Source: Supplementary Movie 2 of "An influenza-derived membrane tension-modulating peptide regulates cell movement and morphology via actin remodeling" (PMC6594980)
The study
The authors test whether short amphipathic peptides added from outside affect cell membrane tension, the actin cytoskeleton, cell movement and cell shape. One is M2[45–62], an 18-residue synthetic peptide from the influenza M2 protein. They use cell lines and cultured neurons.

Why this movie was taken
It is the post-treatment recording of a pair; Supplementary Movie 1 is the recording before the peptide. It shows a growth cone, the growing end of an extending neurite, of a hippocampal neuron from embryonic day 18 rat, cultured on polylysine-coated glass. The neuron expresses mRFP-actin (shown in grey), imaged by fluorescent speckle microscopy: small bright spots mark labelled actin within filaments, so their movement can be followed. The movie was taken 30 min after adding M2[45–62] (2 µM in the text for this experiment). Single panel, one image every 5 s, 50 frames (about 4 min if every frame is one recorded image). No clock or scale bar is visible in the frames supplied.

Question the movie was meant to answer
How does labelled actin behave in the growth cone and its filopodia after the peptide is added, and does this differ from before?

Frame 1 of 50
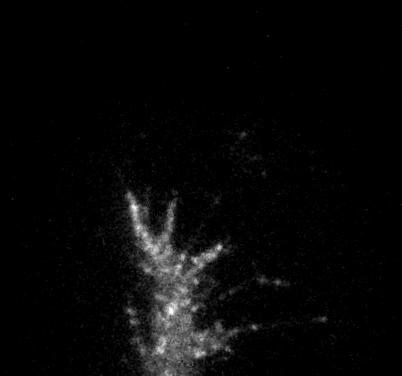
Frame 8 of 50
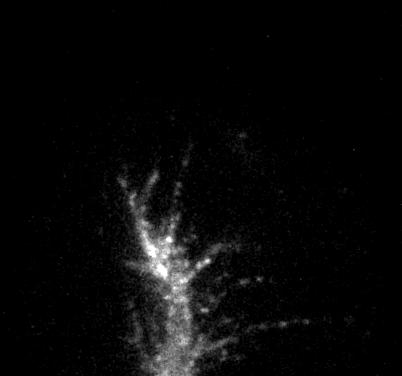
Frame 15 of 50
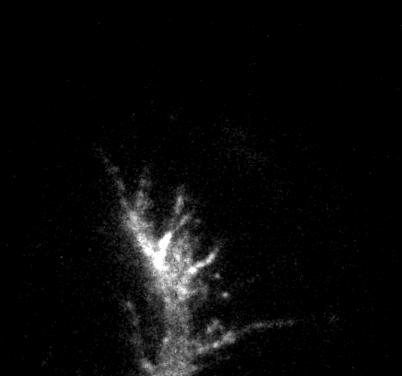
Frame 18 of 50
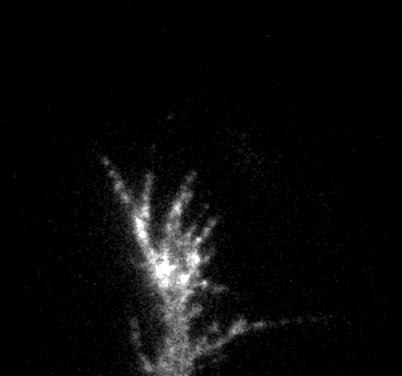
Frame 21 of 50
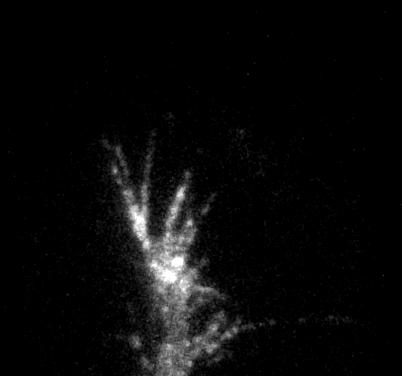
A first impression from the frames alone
A faint actin-speckle patch sits ahead of the growth cone, and the middle filopodium later extends to it. Seen: a very dim cluster of speckles lies well beyond the assembled front from frame 1. It stays in nearly the same place while actin in the growth cone flows, and it can still be made out in many later frames. Over frames 21-28 the middle filopodium swings away from the left filopodium and lengthens until its faint tip reaches this patch. It then keeps that reach for several frames. The notes do not mention the patch. Inference: it could be an adherent remnant of a formerly broader front, a fixed adhesion in an actin-poor veil, another cell's process, or debris. If it is a remnant or adhesion, the filopodium may have been re-entering territory or membrane already occupied, and its long reach would not be new advance. The match in position could also be chance.

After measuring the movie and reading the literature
Faint fixed patch ahead of a growth cone
A dim fluorescent patch fixed to the glass ahead of one nerve growth cone was already there before the peptide was added; a filopodium touches it in both recordings (2 of 2), but filopodia reach as far, and stay out longer, where there is no patch.

What cannot be tested comes first: with mRFP-actin alone, neither the nature of this patch nor its connection to the cell can be established, and everything below concerns one growth cone.

A faint cluster of fluorescent puncta does sit ahead of it. In the frame 1-22 average the patch measures 5.47, against 0.07-2.94 in eight control boxes of the same size. Before and after the filopodium touches it, its centre stays within about 5 pixels. Actin in two filopodial shafts flows rearward at 4-5 pixels per frame; the patch shows essentially no shift.

Supplementary Movie 1, taken before the peptide, shows a similar patch throughout. The movies were rotated differently, but camera hot pixels register them with 24 matches, against 4-5 for scrambled points. In that shared frame the patch moved about 42 pixels vertically, and the side filopodium 40-44 at all eight columns measured. The patch pattern matches at that position (correlation 0.83) and nowhere else (at most 0.43). It therefore belongs to the specimen, is almost certainly the same object in both movies, and predates the peptide.

A filopodium touches the patch in 2 of 2 movies: frames 24-29 and 33-35 of Movie 2 and frames 9-15 of Movie 1. This does not show attraction. The patch is 139 pixels from the fork, and filopodia in patch-free directions reach 143-146. They also stay out longer: longest runs beyond 110 pixels are 10-25 frames toward the left, against 5-7 toward the patch. In Movie 1 the patch signal doubles on contact, but the extra light lies on both sides of the filopodium and the patch's right arm does not brighten in Movie 2. A halo, probably defocus, is the simplest account.

The best reading is a deposit, debris or an old remnant, within ordinary filopodial range. Against it: puncta flicker in Movie 1, the pattern correlation falls from 0.70 to 0.55, and an actin-poor veil would also be stationary. Fading by half does not decide, because the cell's own side filopodium dims too.

The paper does not mention the patch. By eye, the Fig. 6e 'after' kymograph box covers its position. Signal there rises from about 5 to 18 at contact, so the filopodium dominates and the patch adds faint background. The nearest work opened describes actin-rich footprints left by dying cells; filopodia scanning and crossing substrate features are known. The finding is real but ordinary.

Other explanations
1. Remnant of this growth cone's former front (a part of the 0.75): about 0.25. For: same channel, just ahead of the cone. Against: it predates Movie 1, so its origin was not filmed.
2. Adhesion in a living actin-poor veil: about 0.12. For: stationary, puncta flicker. Against: no edge or connection in stretched averages.
3. Another cell's process or living fragment: about 0.1. For: branched shape. Against: no continuing neurite in the field; an out-of-plane one is not excluded.
4. Camera or optical ghost: below 0.03. Against: moved 42 px relative to hot pixels.
5. Patch guides, captures or stalls the filopodium (a separate question, not part of the sum): about 0.05. For: touched in 2 of 2 movies. Against: equal reach and longer stays in patch-free directions. Two contacts cannot be told from chance.
6. Contact lights up the patch: not supported. In Movie 1 frames 9-15 the patch area roughly doubles (7 to 16 above control). Against: the extra light flanks the filopodium on both sides, matches the patch poorly away from it (r 0.17), and the patch's right arm in Movie 2 does not brighten. For: the right arm in Movie 1 rises slightly (about 16-18 to 18-22), and at some rows the light on the right exceeds the left.

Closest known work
PMC12528690 (opened), nearest: retracting apoptotic cells leave membrane-encased, F-actin-rich footprints anchored to the substrate; it also cites retraction fibres and neutrophil trails from healthy cells. Same: stationary, substrate-bound actin-containing material, if the patch is a remnant. Differs: identified by markers, origin filmed, not a growth cone. What is left as new: only that one unidentified patch lay in this field and was touched by filopodia.
PMC3012734 (opened): filopodia scan sideways and retract over 5-10 min; some stabilise on ridges. Same: lateral swing, transient extension. Differs: patterned laminin, stabilised for hours.
PMC3765352 (opened): hippocampal filopodia cross 100-600 nm lines within minutes. Same: passage over substrate features. Differs: engineered lines.
PMC7617726, PMC9786993 (not opened, listings): migrasomes on retraction fibres.

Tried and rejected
Camera artefact. Contact-dependent brightening: mostly a halo on both sides of the filopodium. Special reach or longer stay at the patch: none. Actin flow in the patch: none. Not usable: illumination-disc circle fits, too threshold-dependent; the side filopodium's horizontal shift, poorly constrained; fading as a test of connection to the cell. Searches for growth cone remnants on the substrate: no direct match.

